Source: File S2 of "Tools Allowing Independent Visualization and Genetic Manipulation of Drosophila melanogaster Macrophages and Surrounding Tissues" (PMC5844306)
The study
The authors build transgenic fly lines for imaging, sorting and genetically manipulating plasmatocytes (Drosophila macrophages) independently of the tissues around them, and test the lines in embryos, larvae and adults.

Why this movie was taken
It is part of the description of the line srpHemo-moe::3xmCherry, made for studies of migration. The srpHemo promoter, used to drive expression in plasmatocytes, controls the C-terminal, actin-binding part of Moesin fused to three copies of mCherry (shown in magenta), intended as a reporter of polymerized actin. A live stage 15 embryo, mounted ventrally, with no other treatment described, is filmed at room temperature on a Zeiss LSM 880 with Airyscan and a 63x oil objective. Single panel; each frame is a maximum projection of about 17 µm of planes taken every 1 µm, one frame every 5 s. The printed clock (min:s) runs from 00:00 to 16:35. A scale bar is drawn but its length is not stated.

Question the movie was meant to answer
Where is the actin reporter seen in embryonic plasmatocytes, and how, if at all, do its distribution and the cells' outlines change over time?

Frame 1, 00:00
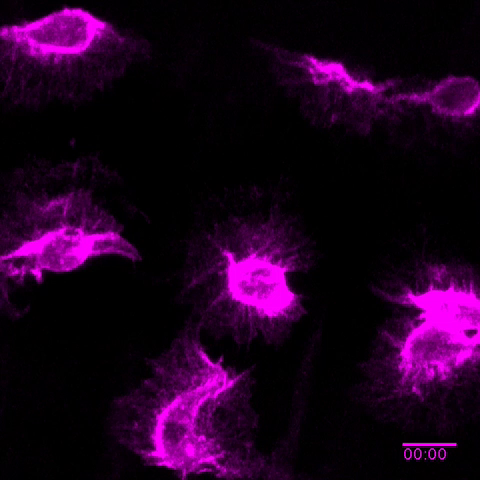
These are plasmatocytes, the macrophages of the fly embryo, which arise in the head mesoderm and by stage 15 have spread through the body. Work in other embryos shows that they patrol the thin, fluid-filled space beneath the ventral epidermis, pushing out flat lamellipodia by actin polymerization, pulling the cell body along with actomyosin, engulfing dying cells and recoiling from one another on contact. Here the srpHemo promoter restricts the Moesin actin-binding fragment to these cells, so mCherry should mark their polymerized actin, along with some unbound reporter. The movie asks where that actin sits and how it reorganizes as the cells change shape.

At the start the cells are already spread and mostly spaced apart. Most have a compact body with strong reporter around its periphery, probably the actin cortex that surrounds these cell bodies in other embryos (PMC11802916), though cell thickness adds to the signal in a projection. In the lowest cell the strongest reporter instead forms a curved ridge along one side. From the bodies extend broad, faint lamellae ribbed with radial fibres, probably actin bundles. The central cell spreads almost all round, whereas the upper-left cell's lamella lies mainly on one side, suggesting polarity, though one frame cannot show direction of travel. At the right, two cell bodies abut or overlap, and a thin process links the upper-right pair. The dark gap between the abutting bodies could be a vacuole or simply space between cells.

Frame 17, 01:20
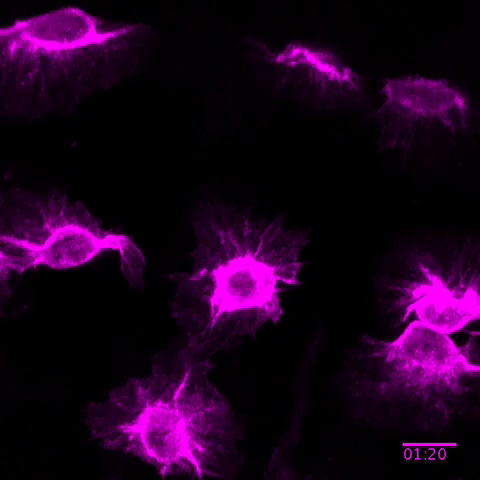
The plasmatocytes rebuild their actin within tens of seconds while their bodies shift only modestly, so lamella remodelling outpaces net movement. In the lowest cell, the curved actin ridge breaks down over the first 40 s, leaving a side spike that then shrinks. Its body becomes rounder, with radial fibres, probably through actin turnover and myosin contraction.

From about 40 to 55 s this cell's lamella meets that of the central cell. Reporter-rich fibres in the central cell then point toward a spike in its neighbour, and by 01:20 those fibres have shortened. In other embryos, colliding plasmatocytes align their actin before recoiling, so this may be an early contact response, but separation is not yet visible.

The upper-right pair loses its linking process between 01:05 and 01:20, as the right-hand cell flattens and spreads. The left cell's arm bends and fans into a small lamella. In the abutting pair, the dark gap now opens between processes, favouring intercellular space over a vacuole.

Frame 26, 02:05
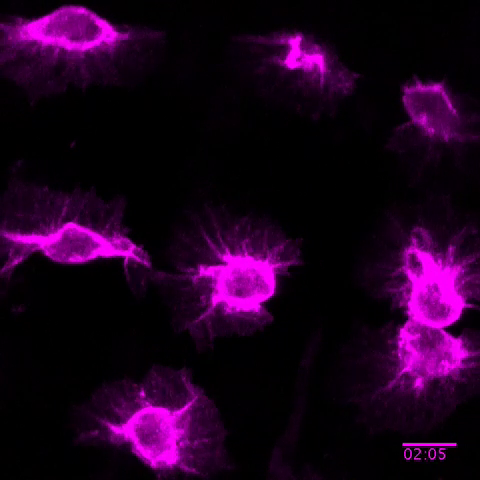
The central and lowest plasmatocytes now complete their encounter and separate, which strengthens the earlier reading of a contact response. Around 01:30 to 01:35, reporter-rich fibres in the two cells line up almost end to end across the overlapping lamellae. By 01:50 the lamellae have parted, and the lowest cell's spike then shortens and swings aside. The bodies hardly move apart, so this is mainly lamellar retraction. In other embryos a myosin-decorated actin fibre links colliding plasmatocytes and holds tension that is released as the lamellae recoil (PMC4398973); the same would explain this, though tension is not measured here.

The central cell gains a new contact as the old one lets go. It extends a thin process toward the left cell's arm, and a faint line joins the two from about 01:50 to 01:55, brightening by 02:05.

In the abutting pair, both cells withdraw their arms on the right, the lower first. The upper body becomes compact and throws up a looped, actin-rich protrusion away from its partner, yet the bodies stay together, so contact does not always bring prompt separation. In the upper-right pair, the left cell's ridge condenses into a clump, probably by contraction, while its neighbour narrows and draws away.

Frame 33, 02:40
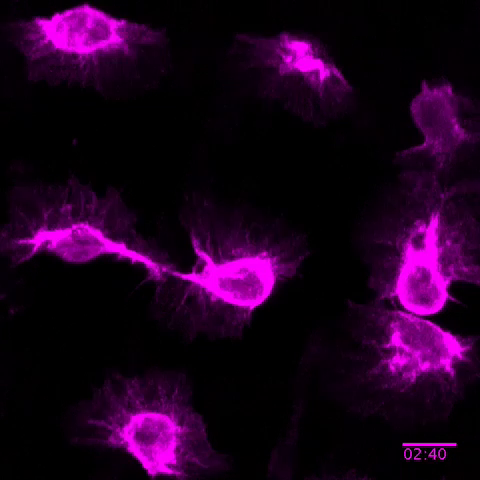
The central and left plasmatocytes reorganize actin along the line of their new contact. The faint link of 02:05 becomes a nearly continuous reporter-rich strand by 02:35, running from one body to the other. The central cell's radial fibres gather toward it, turning the round body teardrop-shaped, while the left cell's opposite arm shortens. This resembles the earlier encounter but reaches both cell bodies. Bundling under myosin tension is likely, though the projection cannot show whether the two actin bundles are physically coupled.

The abutting pair polarizes in opposite directions. The upper cell's body rounds and shifts slightly away, with actin concentrated in a protrusion opposite its partner; the loop there closes around 02:20 to 02:30, then a gap reopens. The lower cell loses reporter from its facing edge and keeps spiky actin on its far side. Only a narrow gap separates the bodies, so repolarization precedes any clear separation, probably a slow repulsion response.

The upper-right cell's cortical signal weakens as it extends a side process, through actin loss or a change in cell thickness.

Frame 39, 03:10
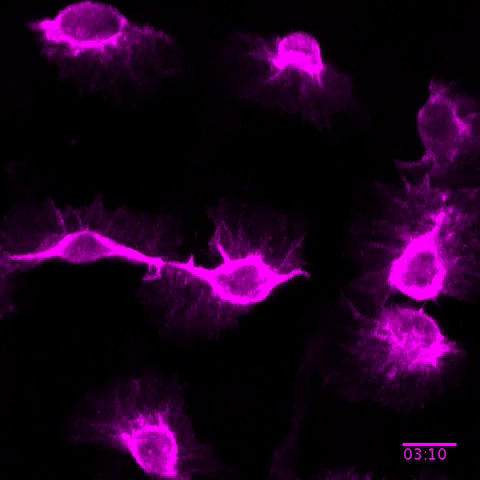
The linked plasmatocytes extend their actin alignment through both bodies without separating. The strand between them persists, while the left cell draws into a slim spindle with a straighter opposite arm. From about 02:55 the central cell grows a tapered process on the side away from its partner, putting arms and bodies roughly in one line. This suggests tension or a shared polarity axis, though neither is measured. A small side loop midway could be slack membrane or a protrusion.

In the abutting pair, the upper cell now moves off: its looped protrusion fills in, becomes a tapered spike and shortens as the body advances toward it. The gap widens mainly through this cell's movement, since its partner rounds up largely in place. This supports slow repulsion, with repolarization preceding translocation.

The upper middle cell's actin clump gives way, from about 03:00, to a smooth dome above an actin-rich base. Contraction probably squeezed the cell body into view; a bleb is possible.

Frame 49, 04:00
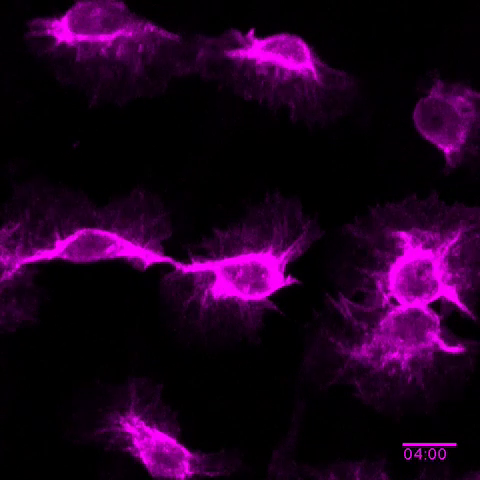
The abutting plasmatocytes come back together, so the earlier reading of slow repulsion described only a temporary separation. At 03:20 to 03:25 a thin process spans their gap, and by 03:35 the bodies touch or overlap in projection. The upper cell replaces its single tapered spike with several spikes and a broad lamella around much of its body, so it loses the polarity that preceded its move away. The process may have pulled the bodies together, but renewed spreading could do the same. Its partner meanwhile grows an actin-rich side arm while reporter around its body stays weak.

The linked pair stays joined, but the midway side loop is gone and the strand tapers to a narrow neck by 04:00. The central cell's opposite process frays into short spikes, weakening the case for one stable shared axis.

The upper middle cell's dome proves to be its body, now stretched into a spindle, so a bleb is unlikely. Its lamella meets that of the upper-left cell from about 03:45 and they share a border by 04:00, with no thick strand between the bodies yet. The upper-right cell retracts its side process and rounds up.

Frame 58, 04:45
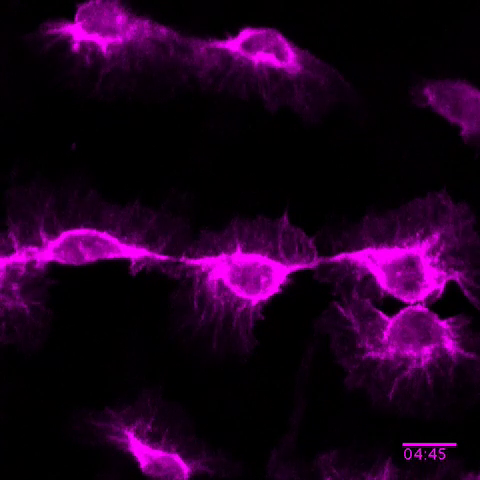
The central plasmatocyte gains a second partner, and actin aligns across this new contact within about half a minute. As its lamella meets that of the upper cell in the abutting pair, a faint, straight fibre appears between them at 04:15 to 04:20. By 04:40 it is a thick, reporter-rich strand. The upper cell's scattered spikes give way to one broad arm, turning its body teardrop-shaped, while the central cell's short spikes become a tapered process. This third example strengthens the link between contact and actin alignment. The older strand persists, so three cells now lie in a chain. Bundling and myosin pulling are probable, but tension is not measured.

The abutting bodies draw apart to a narrow point of contact, with widening gaps either side. Pull from the new strand could contribute. The lower cell loses its side arm but regains cortical reporter and radial fibres, so its earlier weak signal was reversible.

The upper-right cell flattens and moves partly out of view.

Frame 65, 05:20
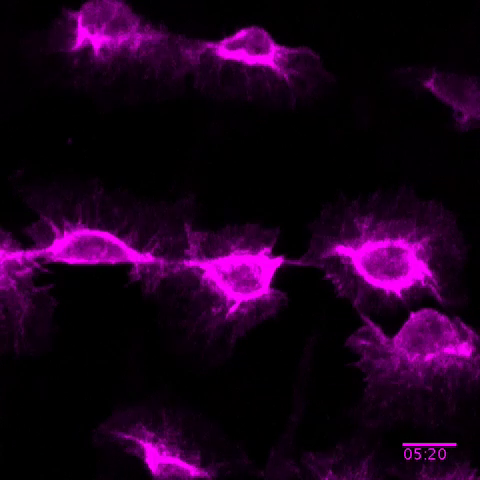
The newer link in the plasmatocyte chain dissolves, but only after its upper cell has moved in along it. From 04:30 to 05:20 the upper cell's body shifts about half a body width toward the almost stationary central cell as its arm shortens, consistent with myosin pulling on the aligned actin, though directed migration could look the same. The strand, thick at 04:40, thins at its middle by about 05:00 and is a faint thread by 05:20, so its strong phase lasted under a minute. The upper cell then rounds up within a cortical actin ring and keeps a broad lamella. The older strand dims at its middle but stays continuous. Actin disassembly or slippage at the contact probably weakens the newer link; the bodies have not recoiled, but the thread has not yet parted.

The abutting pair separates at the bodies. A short tether still joins them around 04:55, then disappears as the upper cell shifts away. The lower cell loses its radial fibres and gathers actin on its far side, consistent with renewed repulsion. Yet an oblique, reporter-rich fibre that sharpens from 04:55 still reaches toward its partner's lamella, so separation is incomplete.

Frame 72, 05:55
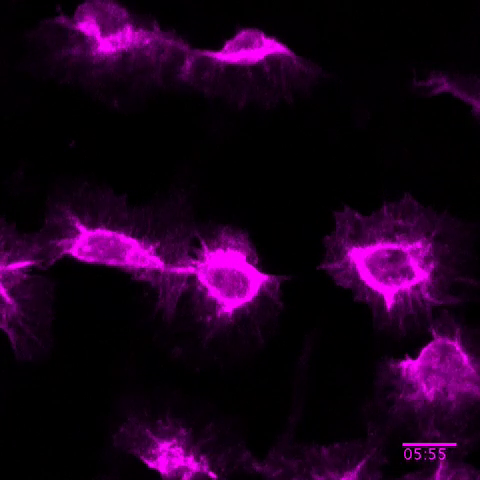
The plasmatocyte chain breaks at its newer contact but tightens at its older one, so the two links behave independently. The thread from the central cell to the upper cell of the former abutting pair parts around 05:30. Both stubs then shorten and the central body rounds up, gathering actin along its upper side. By 05:55 it has shifted about a quarter of a body width away from the broken link, while the upper body stays in place, so any recoil is small and one-sided.

The older strand becomes shorter and more evenly reporter-rich as the left and central bodies approach. The left cell's opposite arm thins from about 05:40 as its body moves toward its partner, but a weak process still runs to the cell at the left edge. Weakening of this counter-pull plus myosin contraction could explain the approach, though directed migration remains possible.

The former abutting pair now separates clearly. The lower body moves away, its facing lamella shrinks, and the last thin processes between them disappear by 05:55, supporting renewed repulsion. Yet the upper cell grows an actin-rich spike roughly toward its departing partner, so it has not simply repolarized away. The lowest cell's ridge breaks into a spiky meshwork, probably through rapid actin turnover.

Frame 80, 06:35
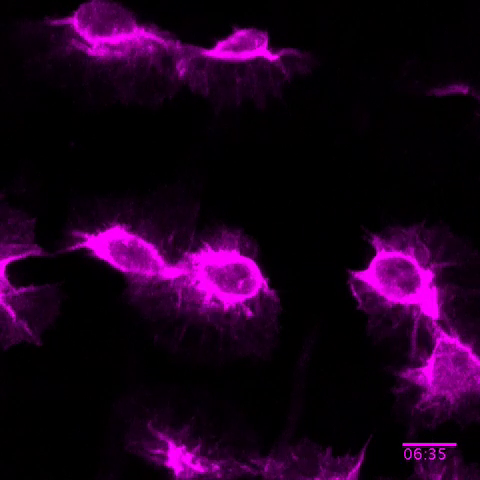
The former abutting plasmatocytes re-establish contact, so their separation was again temporary. At about 06:10, a thin process from the upper cell's underside reaches the edge of its partner. A second, thicker link then takes over: the lower cell's rounded body draws into a point, while the upper cell builds an actin-rich wedge from its nearest corner, and the two nearly meet by 06:35 as the first process fades. The upper cell's lamella shrinks on the side away from its partner and its body shifts slightly toward it. Actin bundling and myosin contraction probably follow the new contact, but renewed protrusion could also bring the tips together. These repeated cycles argue against simple contact repulsion.

The left cell's body keeps moving toward the central cell, shortening their link to a stub. Actin gathers at its trailing end, where the weakened process to the cell at the left edge is stretched thinner. The central cell shifts actin from its upper side toward this partner while keeping a broad lamella.

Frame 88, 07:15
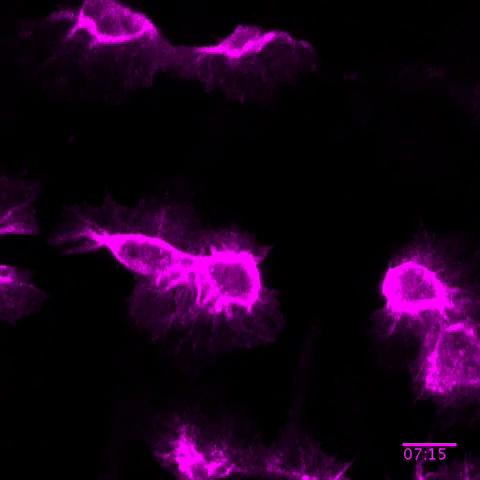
The former abutting plasmatocytes complete their link and then dismantle it while staying close, so the actin arm is transient but the approach outlasts it. By 06:40 to 06:50 the upper cell's wedge reaches its partner as a thick, reporter-rich arm, which then shortens and dissolves between about 07:00 and 07:15. Meanwhile the upper cell's side spike folds into a thickened cortex on the far side, and its rounding body shifts toward its partner. The lower body moves slightly closer, loses its point and gathers actin on the side nearest the central cell. Myosin contraction along the arm or at the upper cell's rear could drive this approach; actin disassembly probably ends the link.

The left cell loses its connection to the cell at the left edge around 06:50, its trailing process fraying into short spikes. Its body continues toward the nearly stationary central cell, whose facing side develops several short fibres, replacing the single stub with a broader contact. Release of the rear tether could help this advance, although the body was already moving before the break.

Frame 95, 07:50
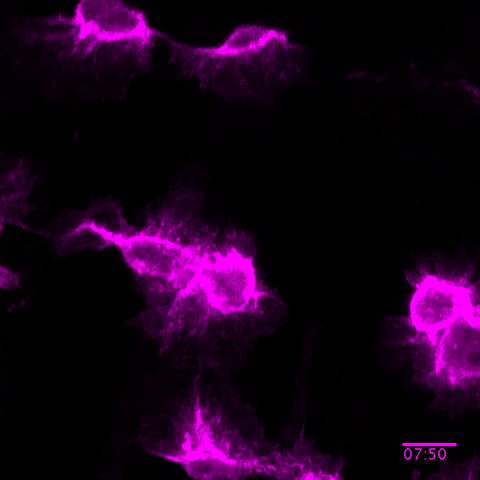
The two plasmatocytes of the repeatedly meeting pair close the remaining gap and press together, after the thick arm between them has gone. The upper cell does most of the moving: its rounded body advances steadily toward its partner, and by 07:40 to 07:50 short, actin-rich processes bridge to it on either side of a small remaining gap. Contraction at the upper cell's rear or pull through these short contacts could drive the approach, so a long aligned bundle is not needed at this stage.

The left cell gathers its frayed trailing spikes into one process by about 07:30, and by 07:40 a thin thread again runs toward the cell at the left edge, so that break was temporary. Its body still edges toward the central cell, where the discrete contact fibres blur into a meshwork.

The lowest cell condenses its meshwork into a tapered spike aimed at the central cell's lamella, perhaps a renewed encounter. The two uppermost cells' lamellae draw apart, leaving a thin strand, probably a retraction fibre.

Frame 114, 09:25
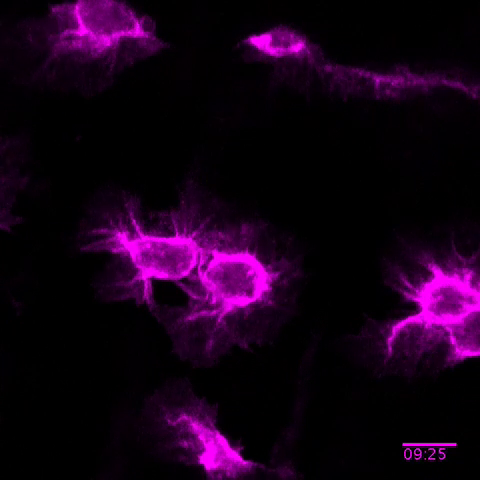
The left and central plasmatocytes partly disengage through actin loss at their contact rather than by moving apart. The meshwork between them breaks into a few thin bridging fibres from about 08:40, and dark gaps open by 08:55. Their bodies barely move, and the left one rounds up. The central cell concentrates cortical actin on its far side and the left cell sprays radial fibres outward, consistent with contact repulsion. Yet tethers remain and the upper gap narrows again by 09:25, so separation is incomplete. The left cell's thread to its edge neighbour is lost early.

The lowest cell's lamella meets the central cell's, then pulls back after about 08:40 as its spike collapses into an oblique ridge. Only a thin fibre bridges the two edges between about 08:10 and 08:35, when a fibre in the central cell briefly points to the same spot; no thick strand joins the bodies, so contact does not always build a strong link.

The upper middle cell loses its retraction fibre and shrinks its lamella, while a reporter-rich sheet, probably the upper-right cell's, extends to reach it. At the right, the upper cell of the touching pair grows a long arm that bends by 09:25, perhaps as tension falls.

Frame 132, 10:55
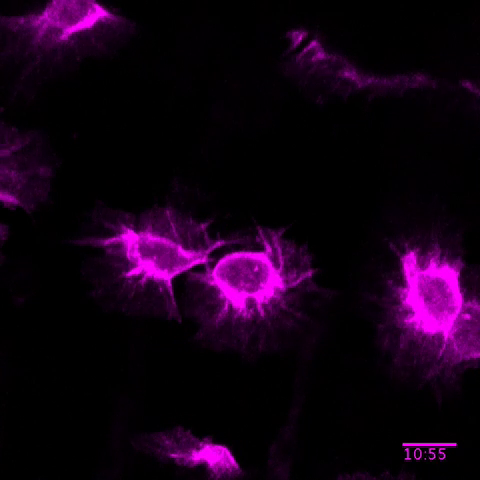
The left and central plasmatocytes first close up again, then reduce their broad contact to thin links. Their lower bridge parts by about 09:40, but their lamellae then spread back toward each other and shrink the dark space between them to a small oval by 10:05 to 10:10. A single upper bridge remains by 10:25; the left body then tapers into it, and by 10:55 it has split into two fine processes. The central cell rounds up, shifts slightly away and builds actin with radial spikes on its lower and far sides, consistent with contact repulsion while residual adhesion holds the tethers. The lowest cell withdraws its lamella and condenses, leaving clear space.

In the right-hand pair, the upper cell loses its bent arm by 09:55, then raises a thick spike on its upper side that shortens as its body edges away. Its partner's cortical signal weakens, though they still touch.

The upper middle cell's body shrinks to a bright clump by about 10:00, which breaks up by 10:45, leaving actin stripes continuous with the sheet. It probably left the imaged depth or flattened; the sheet may therefore partly be its own. A cell at the left edge spreads its lamella into view.

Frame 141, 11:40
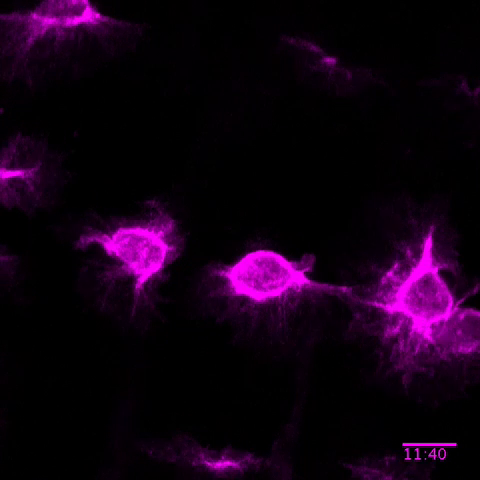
The left and central plasmatocytes finally separate, completing their slow contact repulsion. Their tethers thin and part between about 11:10 and 11:20, and a gap opens between their lamellae. Both bodies then shift apart, and the left cell's pointed facing side withdraws as its body rounds by 11:40. Unlike the earlier lamellar retractions, this release includes movement of the bodies, probably through loss of adhesion followed by contraction of each facing side.

The central cell meanwhile loses its radial spikes, becomes lemon-shaped and re-engages the upper cell of the right-hand pair. Their faint lamellae meet by about 11:10, just before the old tethers part; a thin process crosses the contact from about 11:20, and by 11:40 reporter-rich fibres from both cells nearly line up. The new link could pull the central body onward, but its actin was already biased that way and the contact predates the release. The upper cell's scattered spikes merge into one long spike, while its body stays against its other partner.

The cell at the left edge gathers its fibres into a single bundle, while the upper-right sheet withdraws or thins to a small actin focus.

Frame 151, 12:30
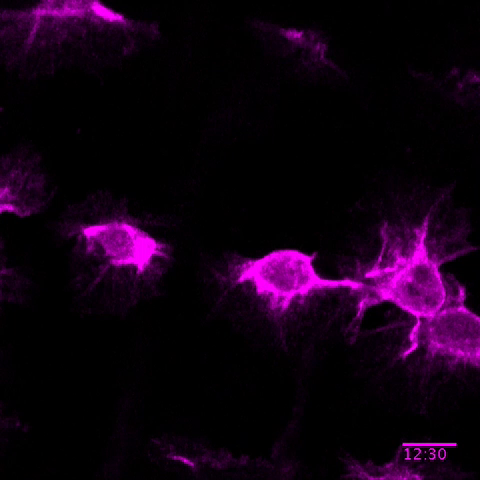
The central plasmatocyte moves away from its former left partner and toward the right-hand pair as its new link gains actin. The faint thread is continuous by about 11:50, then a short, thick, reporter-rich arm by 12:15 to 12:30. The arm extends mainly from the central cell, whereas the upper cell of the pair meets it with a fan of thin branches, so actin organization differs on the two sides. The central body advances as the arm shortens, and the upper body shifts slightly toward it. Myosin pulling on the arm is likely, but directed migration after repulsion would look similar.

The upper cell's tall spike thins, and its lower meshwork resolves into separate processes with dark gaps between them, including one that bends by 12:30. Probably the lamella retracts around remaining adhesions. Its other partner stays in contact, shifting slightly closer to the central cell.

The left cell continues moving away, with actin concentrated on the side facing its former partner. This could be a contractile rear, extending the repulsion into migration.

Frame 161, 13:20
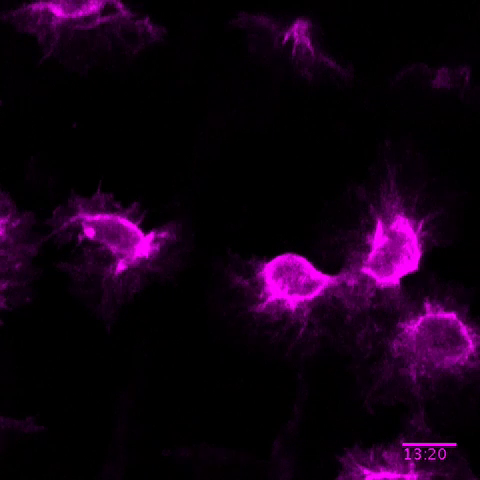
The upper cell of the right-hand pair breaks away from its lower partner and migrates off. Its actin-rich bridge to that partner shortens, then parts between 12:45 and 12:55. Its body shifts about two-thirds of a body width in the 30 s to 13:15, about one and a half times as fast as when it returned to this partner at 06:35 to 07:50. Reporter concentrates along its lower, trailing edge while a fan-like lamella spreads ahead, as expected for a contractile rear and a protrusive front. The partner stays nearly in place but builds a spiky actin rim on its facing side, so repulsion polarizes only one of them away.

The link to the central cell weakens but holds. The arm thins at its tip from about 12:45, briefly lies beside a hooked process from the upper cell, and is a short stub by 13:20, with faint, diffuse reporter still joining it to the upper cell. The central body barely advances, so the arm moves this cell little here, and its remaining hold does not stop the upper cell.

The left cell slows, bends into an arc with a spiky margin and extends a thin process toward its edge neighbour's spreading lamella. The lowest cell's ridge fades, through actin loss or leaving the imaged depth.

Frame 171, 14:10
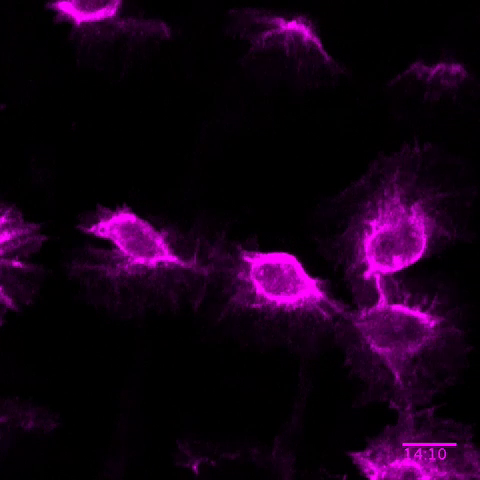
The upper plasmatocyte's departure stalls and its former lower partner moves back beneath it, so their separation was again temporary. From about 13:55 the upper cell's trailing edge extends a process that reaches the partner by 14:00 and persists as a thin, reporter-rich strand. The upper body rounds up with an even cortex while its lamella still fans ahead, suggesting weaker front-rear polarity. The partner had begun shifting toward the central cell before this strand formed, so pull through it cannot have started the movement.

The central cell switches contacts and turns back. Its arm toward the upper cell thins to threads by 13:45 and is then lost, while new fibres reach the lower partner and its pointed side turns that way. Local actin disassembly and regrowth, or a surviving adhesion taking over, could explain this. Its body stops advancing at about 13:35 and shifts back about a quarter of a body width by 14:10, consistent with release of the arm or with active retreat.

The left cell's arc straightens into a spindle as its body moves inward, with a process aimed back toward the central cell, so repulsion did not fix its direction. Its edge neighbour gathers actin into radial bundles, some roughly aligned with the left cell's fibres.

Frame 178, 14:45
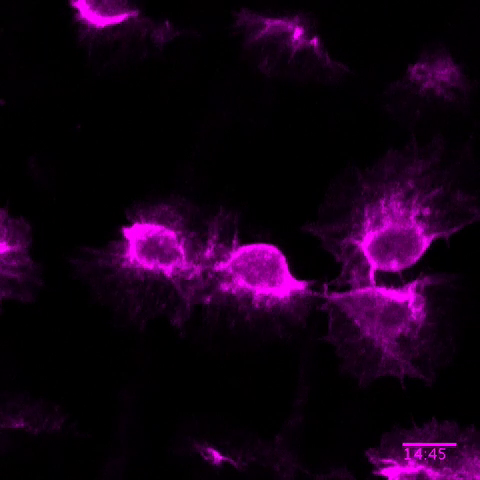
The left and central plasmatocytes come back together, so even their clear separation with body movement at 11:40 was temporary. The left cell's pointed process reaches toward its partner by about 14:20, and several faint fibres bridge the shrinking gap by 14:30. By 14:45 these form a patchy meshwork rather than one strand. Both bodies move inward and round up, each with its strongest actin on the side away from the other, consistent with contractile rears. Pull through the contact could add to this, but tension is not measured.

The central cell thus moves away from the lower partner while a thin process still links them, further weakening the idea that such arms pull it along. The lower partner aligns its upper-edge actin with that process, while losing its tail toward the cell below, and shifts up toward the upper cell. Their strand shortens but persists, and the upper cell sends spikes sideways, so its stalled departure does not resume.

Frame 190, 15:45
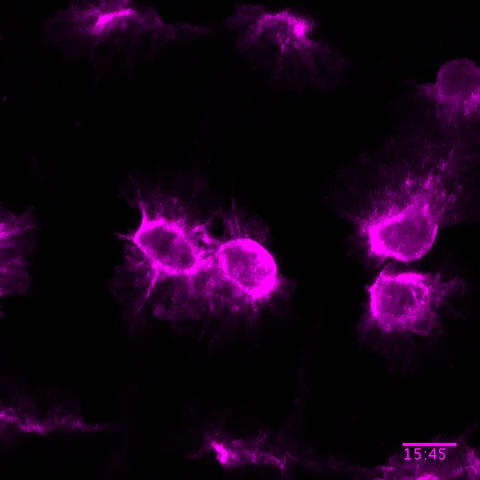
The central and left plasmatocytes close up after the central cell's opposite link breaks, but the approach was under way before the break, so lost counter-pull may help but did not start it. The lower partner's process toward the central cell parts between about 14:55 and 15:05, and its stub shrinks to a point. The central cell keeps its strongest actin along that far side, as a contractile rear would. Between the closing bodies, fine processes ring a small gap, while the left cell sprouts stiff-looking spikes on its far side.

In the right-hand pair, the strand parts by about 15:15. Its remnant on the upper cell folds into a thick actin wedge on the side facing the central cell. The lower cell briefly raises spikes, then by 15:45 absorbs them, withdraws its lamella and rounds up within a strong cortex, probably by contraction. The two bodies stay close, so losing the strand does not drive them apart.

The upper-right cell's diffuse actin focus becomes a smooth round body that shifts outward, either by rounding up or by entering the imaged depth.

